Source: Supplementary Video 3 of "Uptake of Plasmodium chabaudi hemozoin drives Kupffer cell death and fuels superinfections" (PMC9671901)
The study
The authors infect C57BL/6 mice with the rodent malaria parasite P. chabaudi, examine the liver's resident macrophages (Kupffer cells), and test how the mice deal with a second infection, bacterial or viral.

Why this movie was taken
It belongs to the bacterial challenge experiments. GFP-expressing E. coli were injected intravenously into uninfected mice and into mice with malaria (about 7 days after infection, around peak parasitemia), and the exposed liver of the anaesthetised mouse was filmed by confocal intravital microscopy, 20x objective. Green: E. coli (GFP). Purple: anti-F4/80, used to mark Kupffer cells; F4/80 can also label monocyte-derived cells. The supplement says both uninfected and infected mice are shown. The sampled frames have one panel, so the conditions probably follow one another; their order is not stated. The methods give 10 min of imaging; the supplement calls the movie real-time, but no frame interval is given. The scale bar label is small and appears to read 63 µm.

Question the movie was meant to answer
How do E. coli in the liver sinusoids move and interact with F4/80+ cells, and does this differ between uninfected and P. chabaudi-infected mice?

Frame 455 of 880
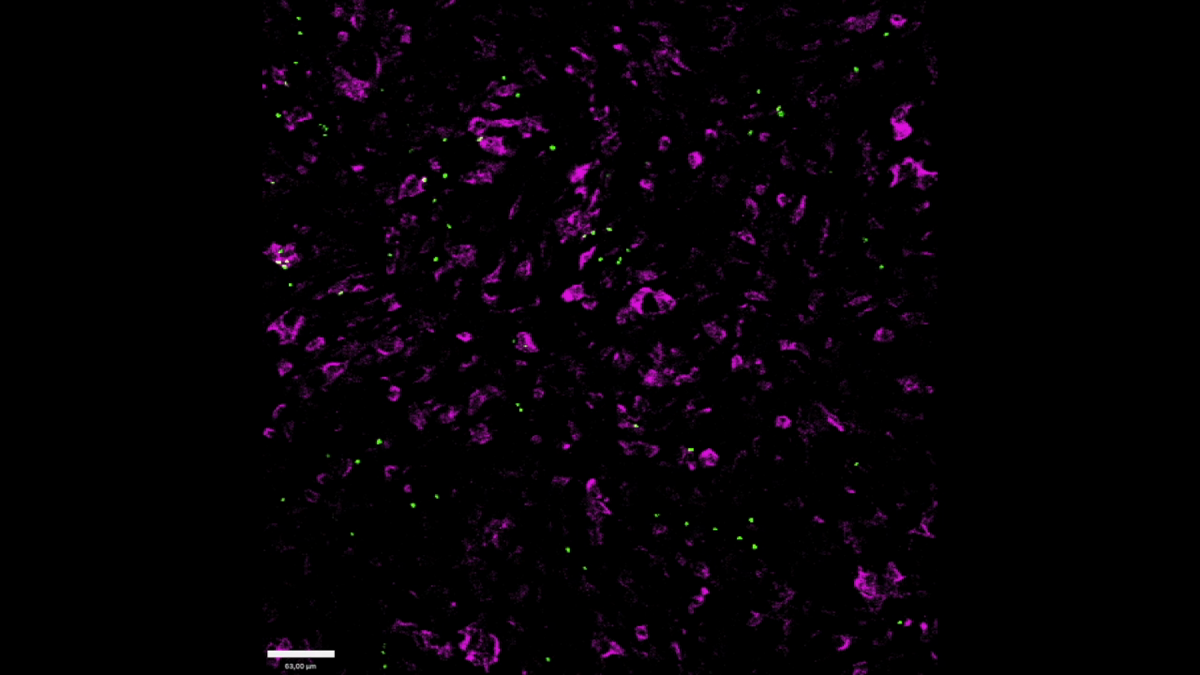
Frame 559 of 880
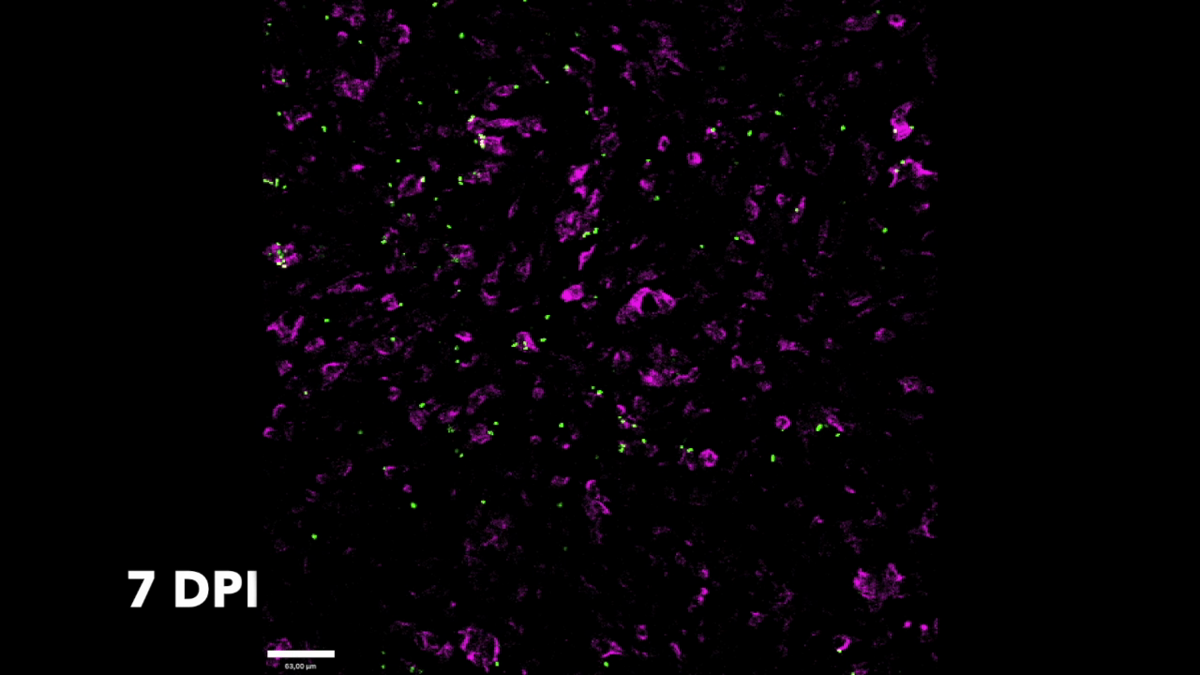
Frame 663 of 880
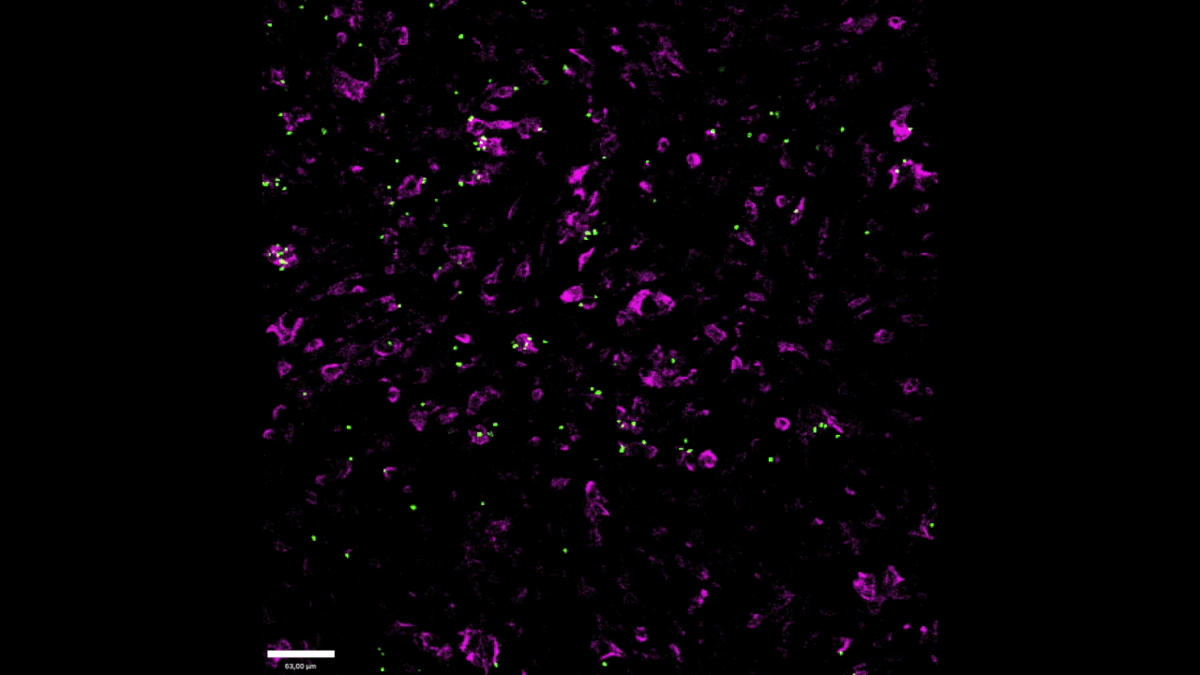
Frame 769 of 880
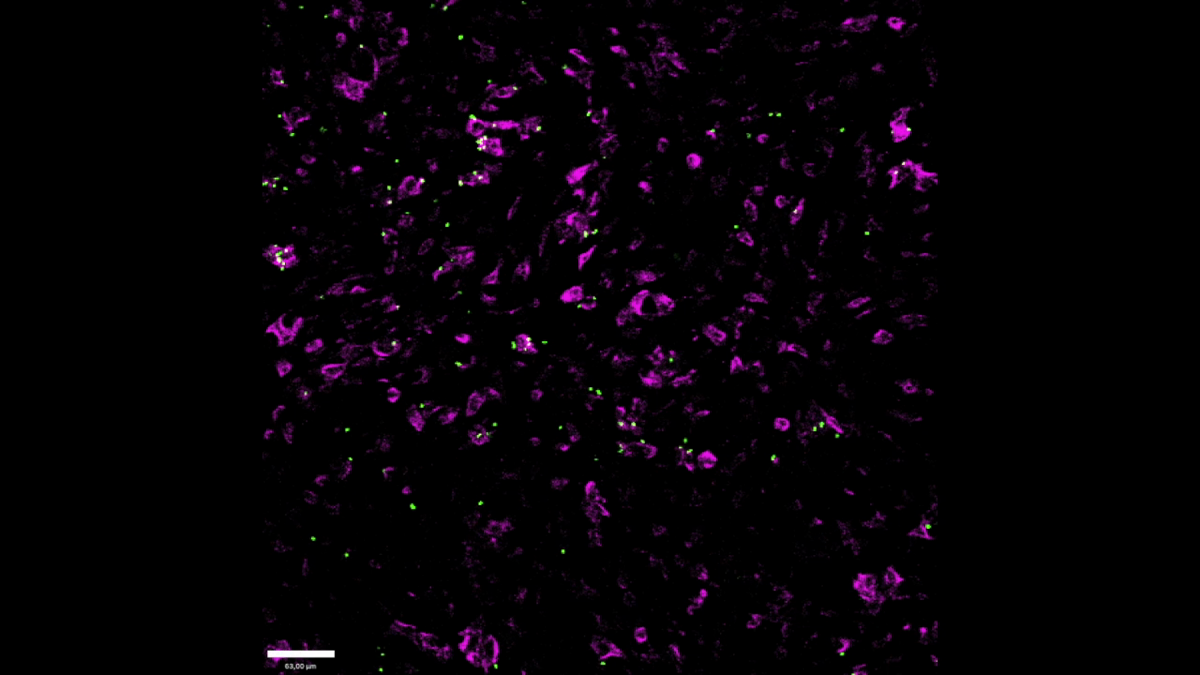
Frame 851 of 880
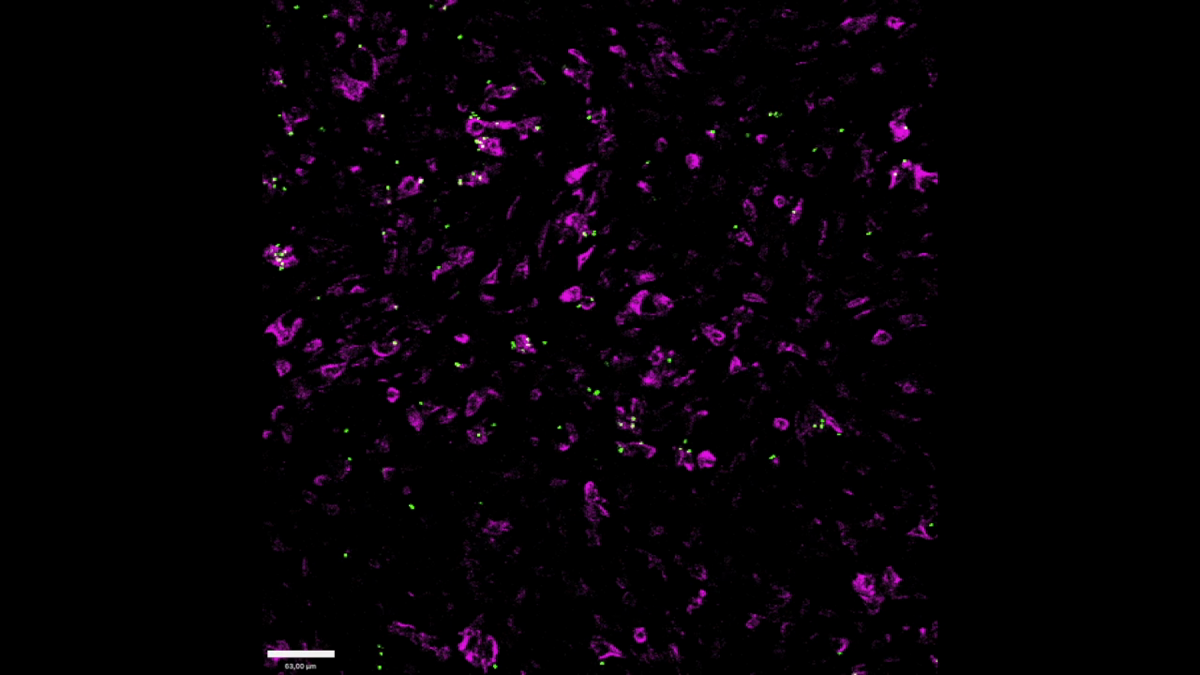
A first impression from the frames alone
At peak malaria, arrested E. coli are retained more stably than in the control, opposite to the simple 'free flow in infected mice' description. Frames and earlier counts: in the infected liver, passing bacteria are densest only in the opening scans (about thirty per scan), fall to about three by frame 559 and about one by frame 663, while about 120 stay arrested. In the control, about twenty per scan still pass at frame 239. Over twenty scans, about 85-90% of bacteria on F4/80+ cells stay in the infected liver, against a third to a half in the control. Inference: malaria may slow or spare early capture yet strengthen holding, through activated macrophages, altered receptors or slower sinusoidal flow. Focal drift lowers the control figure, and the clips may begin at different times after injection.

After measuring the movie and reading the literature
Trapped bacteria hold better in one malaria liver
In the one malaria-infected liver filmed, bacteria soon stopped streaming past and trapped ones stayed put more often than in the one healthy liver, the reverse of the movie's caption, but with one field of each the cause cannot be assigned to malaria.

What is missing comes first. There is one infected and one control field, no frame interval, no flow marker and no z-stack, and only the control clip films the bacteria arriving. A malaria effect therefore cannot be shown here, only a difference between two recordings.

That difference is real. In the infected liver about 22 bacteria per scan pass at the start, 7 by frame 505, 4 by frame 559 and 1-2 from frame 649 on, while about 100-114 stay. In control, 17-20 per scan still pass between frames 49 and 199 and about 8 near frame 370. The caption's free flow in the infected mouse is thus brief, and its near-instant arrest in control is not what this control clip shows.

Trapped bacteria also remain more often in the infected field. Counting only those whose surrounding F4/80 pattern was unchanged, 483/507 observations (146 bacteria) were still in place after 20 scans, against 102/146 (103 bacteria) in control. It holds for bacteria tracked under 15 scans (63/71 vs 36/57), for older ones (420/436 vs 66/89) and early in both clips (117/125 vs 14/19). My first explanation, that the infected set is merely older, does not survive this. Removing macrophage bleed, which had contaminated my first counts, widened the gap.

Several measurements speak against a strong biological claim. Of new arrests in scans 5-30, 65/74 in control and 74/81 in infected lasted 10 scans, nearly the same. Before cleaning, focus matching left only 0.819 vs 0.905. The control plane drifts, to a correlation of 0.59 with its first scan, and a bacterium can leave the plane while the larger macrophage seems unchanged. About 40% of lost sites refill in both clips, well above chance. Against focus as the whole cause, many control losses are abrupt and some show displacement.

Slower or spared early capture is not seen: 144/527 infected and 136/623 control tracks in the first 30 scans lasted at least four scans.

The source reads the movie the opposite way. Its day-7 curve in Fig. 8D is flat, consistent with early arrest and little change, but it shows far fewer loaded cells than control; the movie does not show that gap. Higher bacterial loads in Fig. 8E argue against better overall defence. The nearest assay, in acetaminophen injury, found reduced capture; marrow-derived Kupffer cells can take up more bacteria.

I give recording differences about 50%, firmer holding 25%, slower flow 15%. Deciding needs z-stacks timed from injection in several mice, with plasma dye and blood counts.

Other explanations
1. Firmer holding by F4/80+ cells of the infected mouse (about 25%). For: 63/71 vs 36/57 fresh and 420/436 vs 66/89 older bacteria, focus-matched. Against: one field each; near-equal 10-scan survival of new arrests (65/74 vs 74/81); mechanism (activation, receptors, monocytes) untested.
2. Slower or obstructed sinusoidal flow in infected (about 15%). For: lower shear would hold bacteria and end streaming. Against: no plasma dye and no measurable speed; not tested.
3. Different scan interval, dose or time after injection (about 7%). For: none is stated per clip; infected opens with 67 bacteria, control with 0. Against: equal file frames per scan, which fixes playback only.
4. Detection or display artefact (about 3%). Macrophage bleed was a real fault in my first counts; removing it widened the gap. Two thresholds agree and chance matches are 1-6%. Display gain changes near frames 169, 361 and 671 do not create the gap, which is present before them.
5. The caption's account. For these two clips it fails: streaming is brief in infected and long in control. It may hold for other mice in Fig. 8.

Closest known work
Nearest: PMC9671901 (the source, opened): same movie, opposite reading; a flat day-7 curve. Left as new: the measured retention and the brief streaming in the infected clip.
PMC7880414 (opened): intravital GFP E. coli capture by KCs, reduced in acetaminophen-injured liver; captured = more than 2 min on a KC. Same assay; no malaria; capture is counted, release was not seen in the passages read.
PMC5028381 (opened): bone-marrow-derived KCs take up N. meningitidis and L. monocytogenes more than resident KCs, after irradiation, at 2 h. Uptake, not holding under flow.
PMC7344233 (opened): P. yoelii impairs Listeria clearance; splenic phagocytes have fewer bacteria at 2 h, then fail to restrict them. No liver imaging; the lower early number speaks against stronger capture.
PMC4006898 and PMC6783440 (search listings only, checks, not opened): malaria with Salmonella; KC capture of fungi.

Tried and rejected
Clip phase and age of the trapped set as a sufficient cause: rejected by age-matched counts. Bulk lateral drift: under 1 px control, about 2 px infected, corrected. Chance re-occupation: 1-6%. Threshold: 35 and 70 agree. Bleed-through as the source of infected stability: rejected, removal widened the gap. Sudden whole-field focus jumps: losses per scan variance/mean 1.23 and 1.22. Slow focus drift: matched for, not fully excluded. First registration script failed and was replaced. Searches on malaria phagocytic activity, liver flow and KC dwell gave no direct match.

